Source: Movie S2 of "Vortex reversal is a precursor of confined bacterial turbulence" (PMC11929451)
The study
The authors confine concentrated, swimming Bacillus subtilis (strain 1085) in cylindrical wells 30 µm deep, between two thin PDMS membranes that let oxygen in, and vary the well radius to see how confinement affects collective motion.

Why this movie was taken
It shows one well as an example of the flow at one radius. The grey image is from an inverted microscope with a 10x objective, recorded at 50 frames per second for 150 s. Green arrows are bacterial velocity from particle image velocimetry. The red and blue overlay is local vorticity, with opposite colours for opposite signs; the colour bar is not in the frame. Single panel, real-time playback, clock in seconds at top left. Scale bar 20 µm.

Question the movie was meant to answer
How is the collective flow in one well organised in space, and does it change over the recording?

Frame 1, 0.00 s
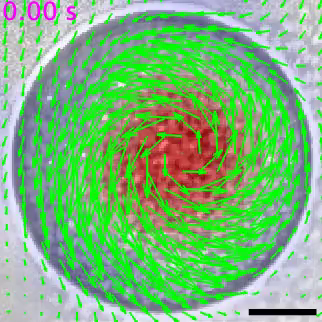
This well holds a dense suspension of *Bacillus subtilis*, rod-shaped cells that swim by pushing fluid backward with rotating flagellar bundles. Each cell is a "pusher", drawing fluid in from its sides and expelling it fore and aft. In dense suspensions, steric contact aligns neighbouring rods and their combined flows carry them along; unconfined, this typically produces transient swirls and jets. Oxygen entering through the PDMS membranes sustains respiration and hence motility. The curved wall limits how large a swirl can grow and guides cells along it, so the experiment asks what pattern this confinement selects and whether it lasts.

At the start, the population is already organised as a single well-spanning vortex. Velocity vectors circulate counterclockwise as viewed, around a centre slightly offset from the well's middle. They are longest at intermediate radii and shorter near the centre and wall. Strong vorticity of one sign fills the core, while weak opposite-sign vorticity near the wall fits speed dropping outward through shear; vectors there still follow the main rotation, so I see no counter-rotating edge current. Arrows outside the well should not be read as swimming bacteria. One frame cannot show whether this handedness was chosen by chance or will persist.

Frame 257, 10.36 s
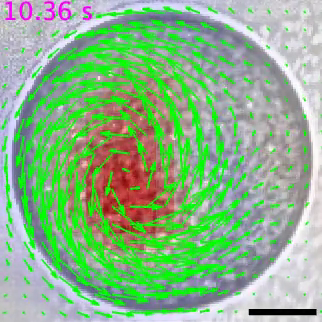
The bacteria briefly lose their single vortex and then recover it. Between 8.40 and 8.68 s, cells that had gone slow along one side of the well begin turning clockwise, and by 8.68 s they form a closed counter-rotating vortex roughly 40 µm across that runs backward along its stretch of wall. At 8.96 s the counterclockwise core has split into two centres beside it, so three vortices share the well and swimming vectors are short. The clockwise vortex then fades: by 9.80 s only a patch of opposite-sign vorticity is left, and by 10.36 s one counterclockwise vortex again dominates, its core about 10 µm off-centre, with fast swimming around it and a nearly stagnant crescent along the far wall.

The stagnant crescent lies near where the counter-vortex died, so its cells probably still swim but share no common direction yet, and their pushes cancel. A change this fast does not suggest local oxygen loss or dead cells. Bending instability of the pusher suspension probably buckled the flow far enough to make opposite turns; the original rotation won, perhaps because more of the population and the wall still carried it.

An earlier, milder slowing at 4.2 s passed in well under a second with no second vortex.

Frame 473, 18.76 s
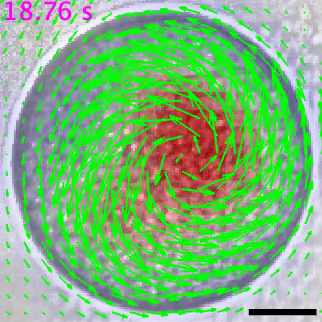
The bacteria that had stalled along one stretch of wall rejoined the counterclockwise stream within about 1.4 s, and by 18.76 s that same arc carries fast flow. This rapid recovery fits cells that had lost common alignment rather than motility.

The vortex then weakened without breaking up. Near 13 s its core stretched across the well and swimming vectors shortened, but by 14.56 s the core was compact again and the flow strong. Bending instability probably disrupts the shared orientation, while the curved wall and the surviving rotation realign the cells with the same handedness.

The core also travels around the well in the cells' own direction. Over these 8 s it makes roughly one and a half net counterclockwise turns, but unevenly: it sweeps around one side from 13.7 to 15 s, then backs up near 16 s while it lies close to the middle, where its bearing means little. It ends about 7 µm off-centre, opposite its place at 10.36 s, with the slower wall arc again opposite the core. Opposite-sign vorticity remains mostly peripheral, and no counter-rotating vortex returns. The bend that displaces the core is probably carried along by the circulating cells.

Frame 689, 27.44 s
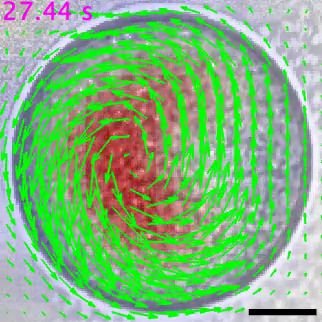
The bacteria keep their counterclockwise handedness, but their vortex both pulses in strength and wobbles about the well. By 20.44 s swimming vectors are somewhat shorter and the vorticity is weak and smeared along an elongated core. By 21.84 s the flow is strong again around a compact core. This milder dip and recovery supports the idea that bending repeatedly disturbs cell alignment, while the wall and remaining circulation restore it.

The core is orbiting rather than wandering at random: followed in small steps, it makes about two and a half counterclockwise turns in this stretch, roughly 3.5 s per loop, in the cells' own direction. The pace is uneven. It lingers on one side near 22 s and again near 26.5 s, and sweeps quickly between. From 25.2 s the core is 9-12 µm off-centre, and it ends at about 9 µm.

At 27.44 s cells stream fast between core and nearby wall. Across the well they move more slowly, yet parallel to the wall, so alignment there is not lost as it was at 10.36 s. No reversal or second vortex appears.

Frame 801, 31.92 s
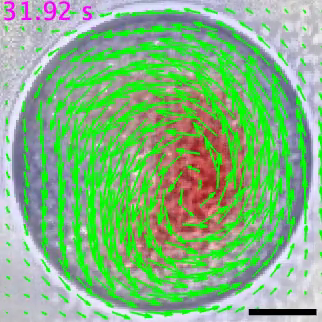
The bacteria keep one counterclockwise circulation while the vortex core changes between a single off-centre spot and a stretched or double form. By 28.28 s it lies as a stretched band near the well's middle. At 29.12 s it has two vorticity peaks of the same sign either side of a slow centre, still inside one well-wide swirl. By 29.68 s the peak toward one wall is the stronger and the core is still elongated, so the population recovers an off-centre vortex rather than dividing into two lasting ones. Bending probably buckled the aligned cells in the core, while the wall-guided stream kept the handedness. PIV shows flow, not cell orientation, so defects in alignment remain a guess.

The surviving core then moves about a third of a turn counterclockwise by 30.52 s and keeps going in that direction to 31.36 s as it broadens, before it crosses near the middle and is displaced again by 31.92 s. Over the whole stretch it makes roughly one and a half turns, about 3 s per loop, so the orbit persists but is interrupted when the core stretches through the middle. Cells opposite the core stay slower but wall-parallel.

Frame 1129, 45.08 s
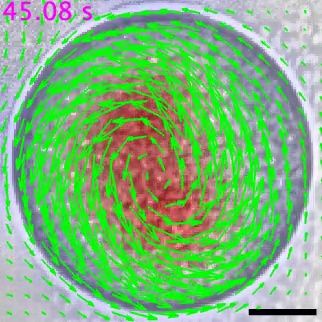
The bacteria still share one counterclockwise circulation, but twice it weakens as the core buckles. At 34.16 s the core is compact and off-centre, with slower cells along the opposite wall. By 36.40 s it is a band across the middle. Within about half a second the core is thrown some 15 µm off-centre, the cells opposite it nearly stall, and swimming vectors stay short from about 37.0 to 39.2 s. They are long again by 40 s, and at 40.88 s the core is compact but still 6-8 µm off-centre.

A second, briefer slowing follows at 41.7-42.3 s, again with a displaced, stretched core, and is over by 42.84 s. Both fit bending that disrupts alignment in the core before the wall-guided stream reorganises it. Stretching alone does not ensure a collapse: at 45.08 s the core is again elongated, with a slow middle, yet the surrounding flow is fast. The renewed speed argues against progressive oxygen loss, since cells short of oxygen would probably keep slowing.

The dips are unevenly spaced. The core makes about one and a half net counterclockwise turns in 13 s, slower than before, because it repeatedly lingers on one side.

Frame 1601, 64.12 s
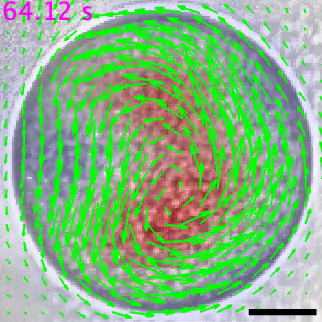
The bacteria now hold their vortex at its steadiest. From 45.08 s to about 55 s swimming never weakens: long vectors encircle a strongly rotating core that stays, for most of this time, within about 4 µm of the well's middle. A core close to the centre leaves no slow crescent at the wall, so nearly the whole population shares in the circulation.

The flow then eases. By 57.68 s vorticity is smeared diagonally, and at 58.52 s the core is stretched and about 10 µm off-centre while swimming is at its slowest here. It is fast again by 59.1 s, compact by 60.76 s, then weaker by 64.12 s.

At 64.12 s the core is a bent band with vorticity toward both ends. Cells turn around a centre roughly 10 µm off the middle, near one end. Along one side of the well they stream in a nearly straight, parallel sheet, and opposite-sign vorticity reaches about 30 µm inward from the wall. Cells there remain aligned while the core is disrupted, fitting buckling of the core rather than widespread loss of motility. That opposite-sign vorticity reflects slower flow near the wall, not a counter-rotating vortex; handedness holds.

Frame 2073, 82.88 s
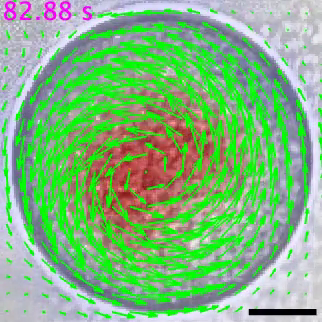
The bacteria come close to losing their organised vortex. They first recover from the buckled state at 64.12 s: by 67.20 s fast swimming encircles a compact core, and at 70.28 s the core is stretched but the flow stays fast. Near 72 s strong opposite-sign vorticity appears beside a nearly stagnant stretch of wall, without a closed counter-rotating loop, and at 73.36 s the core is about 10 µm off-centre with slow cells opposite. By 76.72 s it is nearer the middle again.

Swimming then collapses for about 3 s, from 77.3 to 80.4 s, the longest weak spell so far. At 77.56 s the core has split into two counterclockwise centres with a nearly still wedge between them. One centre then survives 14-17 µm off-centre, and at 79.80 s the cells across the well are slow but not reversed. Unlike at 8.68 s, no clockwise vortex closes. Bending probably disrupts alignment across the well's interior, so the cells' pushes partly cancel, while cells along most of the wall keep the old direction.

The recovery is abrupt: the flow is weakest near 80.1 s, one central core has re-formed by 80.64 s, and by 80.92 s swimming is fast. That is far too quick for lasting oxygen loss, and handedness is unchanged at 82.88 s.

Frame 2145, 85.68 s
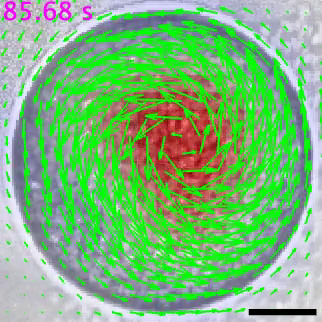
The bacteria carry the vortex core around the well in their own counterclockwise direction. The elongated core first pivots counterclockwise, turning through about a right angle from 82.88 to 83.72 s. Its centre is then displaced to successive sides of the well, covering about half to two-thirds of a turn between 83.72 and 85.12 s, and it lingers on that side until 85.68 s, when it lies about 7 µm off-centre. At the faster pace a loop would take only 2-3 s, but the stall shows that pace is not kept. The swimming population probably transports a bend in its alignment around the well.

Swimming slows by 84.28 s and is weakest from 84.56 to 84.84 s, exactly when the core is farthest out, about 12 µm from the centre; it is fast again by 85.40 s as the core moves inward. A displaced core leaves much of the population in the slow region opposite, which is one plain reason for the dip. Vectors stay smooth and parallel there, so those cells slow without visible in-plane disorder; cells tilting along the well's depth, or PIV underestimating speed, could contribute. Handedness never changes.

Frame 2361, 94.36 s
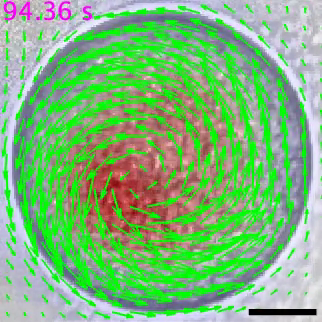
The bacteria carry their vortex core counterclockwise in bursts, separated by moments when it stretches back through the middle. They keep fast flow around a nearly central core until about 88.2 s. The core then moves off-centre and, from 88.76 to 89.60 s, sweeps nearly half a turn in the cells' own direction. It does not complete that loop along the wall: at 89.88 s it is a long band across the middle, and by 90.16 s the stronger vorticity lies once more near where it began.

A second, slower sweep carries it around nearly half a turn by 92.96 s, where it is about 11 µm off-centre. The core then broadens over the middle, at 94.08 s it is a ring of vorticity around a slow centre, and by 94.36 s one side takes over opposite to where it was at 92.96 s. A single loop of fixed period therefore does not describe this stretch.

Swimming slows only modestly, around 90 s and again near 93.5 s, both times as the core stretches. At 91.56 s cells opposite the core are slow but still stream parallel to the wall, so they keep a common direction. A bend travelling around the well and repeatedly re-forming remains my guess. Handedness holds.

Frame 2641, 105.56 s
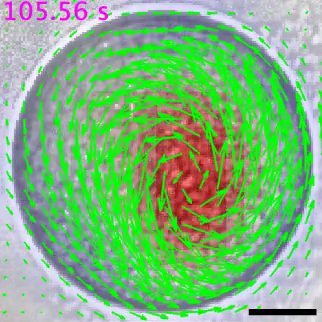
The bacteria carry their vortex core around the well in its most regular orbit so far, lose strength briefly, then rebuild. From 94.36 to 105.56 s the core makes a little over three counterclockwise turns, about 3.4 s per loop, nearly always stepping in the cells' own direction. Swimming stays fast to 101.92 s, when slow but wall-parallel cells line the wall opposite the core.

From 103.3 to 103.9 s swimming vectors are short, and the core is a weak, bent band with two vorticity peaks of the same sign near opposite walls. By 104.44 s one peak has taken over and the flow is strengthening. This core then sweeps some two-thirds of a turn in just over a second, and by 105.56 s lies about 8 µm off-centre on the far side, close to where the other, vanished peak had been.

The dip again comes with a disrupted core, which fits buckling, although vectors stay smooth and ordered around it; cells tilting along the well's depth could add to the slowing, but that is a guess. Speed returning this late argues against oxygen exhaustion. Handedness survives.

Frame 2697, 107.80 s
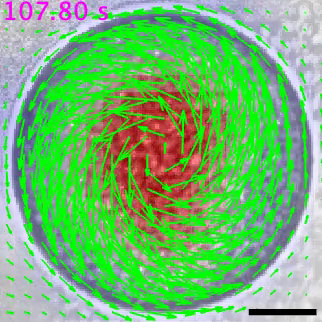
The bacteria carry their off-centre vortex counterclockwise around the well, then pull it back toward the middle, where nearly the whole population shares in fast circulation. Between 105.56 and 106.68 s the core passes along successive sides of the well, covering roughly half a turn while its offset shrinks from about 8 µm to within a few micrometres of the centre. At that pace a loop would take about 2 s, at the fast end of what the core has done so far, so its orbit speeds up and slows and gives way to central phases. A travelling bend in cell alignment that relaxes as the wall-guided stream becomes more symmetric remains a plausible guess.

Swimming vectors shorten slightly near 106.96 s, with the core nearly central and rounded, but the flow remains about as fast as usual for this well, so this is a ripple rather than another dip. By 107.80 s formerly slow cells opposite the core stream fast, and the flow is among the strongest so far, with handedness unchanged. Strong swimming coming with a central core fits the idea that displacement of the core is what leaves part of the population slow.

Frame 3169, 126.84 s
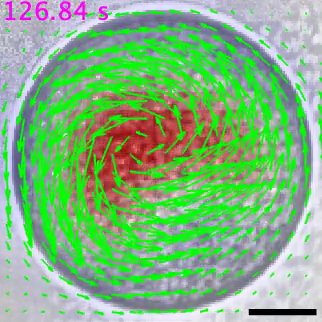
The bacteria let their counterclockwise vortex fade and rebuild twice, and end in a buckled, off-centre state. The first slowing runs from about 112.5 to 114.2 s. At 112.84 s the core is thrown some 14 µm off-centre, and at 113.12 s a patch of cells near the opposite wall is almost still. By 114.24 s the core is nearly central again and the arrows form smooth circles, but swimming is still weak, so speed recovers slightly later than shape. By 117.32 s cells swim about as fast as at 107.80 s, around a stretched but central core. Such full recovery this late again argues against oxygen exhaustion.

A second and deeper slowing follows at 124.3-125.2 s. The core stretches into a band with two vorticity peaks of the same sign, and its stronger part moves about 12 µm off-centre before fast flow returns by 126 s. Both slowings come with a displaced or divided core, which fits buckling of the aligned cells; tilting in depth is only a guess.

By 126.84 s cells turn around one part of a long, bent band, stream in a nearly straight sheet along its side, and move slowly but wall-parallel opposite the core. This resembles 64.12 s, so the same bending probably recurs. The core makes about two net counterclockwise turns in these 19 s, and handedness holds.

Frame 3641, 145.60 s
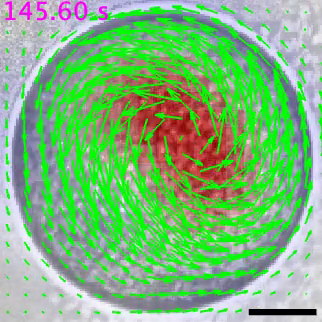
The bacteria rebuild one counterclockwise vortex after the buckled state at 126.84 s, by way of a divided core: at 128.24 s two vorticity peaks of the same sign sit either side of a slow centre, and at 130.20 s swimming is briefly weak around one core about 10 µm off-centre. By 133.00 s fast swimming surrounds a stretched, nearly central core.

At 136.08 s swimming vectors are shorter across the well and vorticity is weak and broad, yet the cells circulate smoothly around a point near the middle. This slowing lasts only about half a second and follows a stretched core. It is the clearest case of slowing with a central core; cells tilting in depth, or PIV underestimating speed, remain guesses. By 139.44 s the flow is strong again, so even this late, lasting oxygen loss is unlikely. Another short slowing, near 142 s, again finds the core about 8 µm off-centre.

From 142.52 to 145.60 s the core drifts counterclockwise around about half the well and ends about 9 µm off-centre, with slower, wall-parallel cells opposite it. The core makes nearly five net turns in these 19 s, about 4 s per loop. The population keeps one handedness throughout, while activity keeps bending, displacing and weakening the vortex without a fixed rhythm.

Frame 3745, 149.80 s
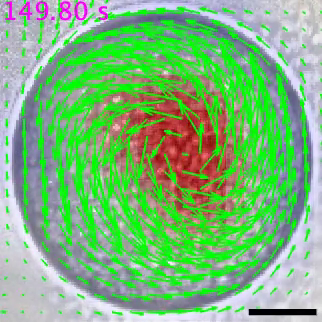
The bacteria finish as they began, sharing one well-wide counterclockwise vortex, after another brief weakening and recovery. By 146.16 s swimming vectors are shorter, and the core sits about 10 µm off-centre. Cells opposite it flow slowly in a smooth, nearly straight sheet, so they keep a common direction while the displaced core leaves them slow. From 145.60 to 147.00 s the core moves about a quarter turn counterclockwise and draws inward, to lie almost centrally by 147.56 s. Flow is fast again, and from 148.40 to 149.80 s the core, about 5 µm off-centre, sweeps most of a full turn in the cells' own direction, one of its faster loops.

The core therefore orbits to the very end, with pauses and central phases between sweeps. Respiration presumably still powers vigorous swimming at 150 s. My last note did not explain why the handedness lasts; one well shows only that it persisted. Confinement probably selects the single vortex, while pusher-driven bending keeps disturbing it and the circulating cells carry the disturbance around the well.

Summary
Dense *Bacillus subtilis* swim by pushing fluid with flagellar bundles. Contact and shared flow align neighbouring cells, and confinement probably gathers them into one well-wide vortex; in other work, bacteria in small circular chambers likewise settle into a single stable vortex (PMC6203773). Here the population's net rotation is counterclockwise from 0 to 149.80 s. Only once, at 8.68 s, does a clockwise vortex form beside it, and it is fading about a second later.

Within that circulation the core keeps changing. It moves up to 17 µm off-centre (78.40 s), stretches into a band, or shows two same-sign peaks (29.12, 77.56, 103.60, 124.88, 128.24 s). It travels around the well in the cells' own direction, about 27 net turns in 150 s. Swimming repeatedly weakens and recovers, most deeply at 8.7-9.5, 77.3-80.4 and 124.3-125.2 s, mostly when the core is displaced or divided.

Pusher-driven bending of cell alignment probably causes these disturbances, while the curved wall and surviving circulation may rebuild the vortex. Fast swimming at 149.80 s argues against lasting oxygen exhaustion, so respiration probably still powers motility.

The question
The movie answers this clearly. The bacteria form a single vortex: strong vorticity of one sign fills the core and weak opposite-sign vorticity lies mainly near the wall, where flow slows without lasting reversal. Frames at 0.00, 51.52, 107.80 and 149.80 s show it at its clearest. In two other wells filmed in the same study the inner rotation keeps changing sign; here it never does.

The vortex persists but is not steady. It is calmest from about 43 to 55 s, with a nearly central core, and closest to breaking up at 8.7-9.5 s and 77-80 s. I saw no lasting trend: swimming is as fast, on average, in the last third as in the first. The core's orbit averages about 5-5.5 s per loop but is irregular, from about 2 s during sweeps to long pauses, and it stretches back through the middle. One well cannot show how radius sets the pattern.

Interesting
1. The core orbits in the cells' own direction. When it is clearly off-centre, about four in five of its steps, taken every 0.28 s, are counterclockwise. A bend in alignment may be carried around the well by the circulating cells. I am confident of the orbit and unsure of the cause. Wells of both handedness would test whether its direction follows the circulation.

2. Swimming slows when the core moves out. In the slow spells the core lies on average 10 µm off-centre, against 5 µm otherwise, so a cell population partly left in a slow region explains much of the dip. Short slowings with a near-central core (136.08 s) also occur; there cells could tilt along the 30 µm depth, or PIV may underestimate speed. Fast three-dimensional imaging of sparse fluorescent cells would separate these.

3. The well briefly attempts another state. At 8.68 s a clockwise vortex roughly 40 µm across forms beside the counterclockwise one, and the core splits in two, before the original rotation wins. This suggests, as a guess, that the single vortex lies near the edge of a multi-vortex regime. Slightly wider wells, and imaging of cell orientation, since PIV shows only flow, would test it.

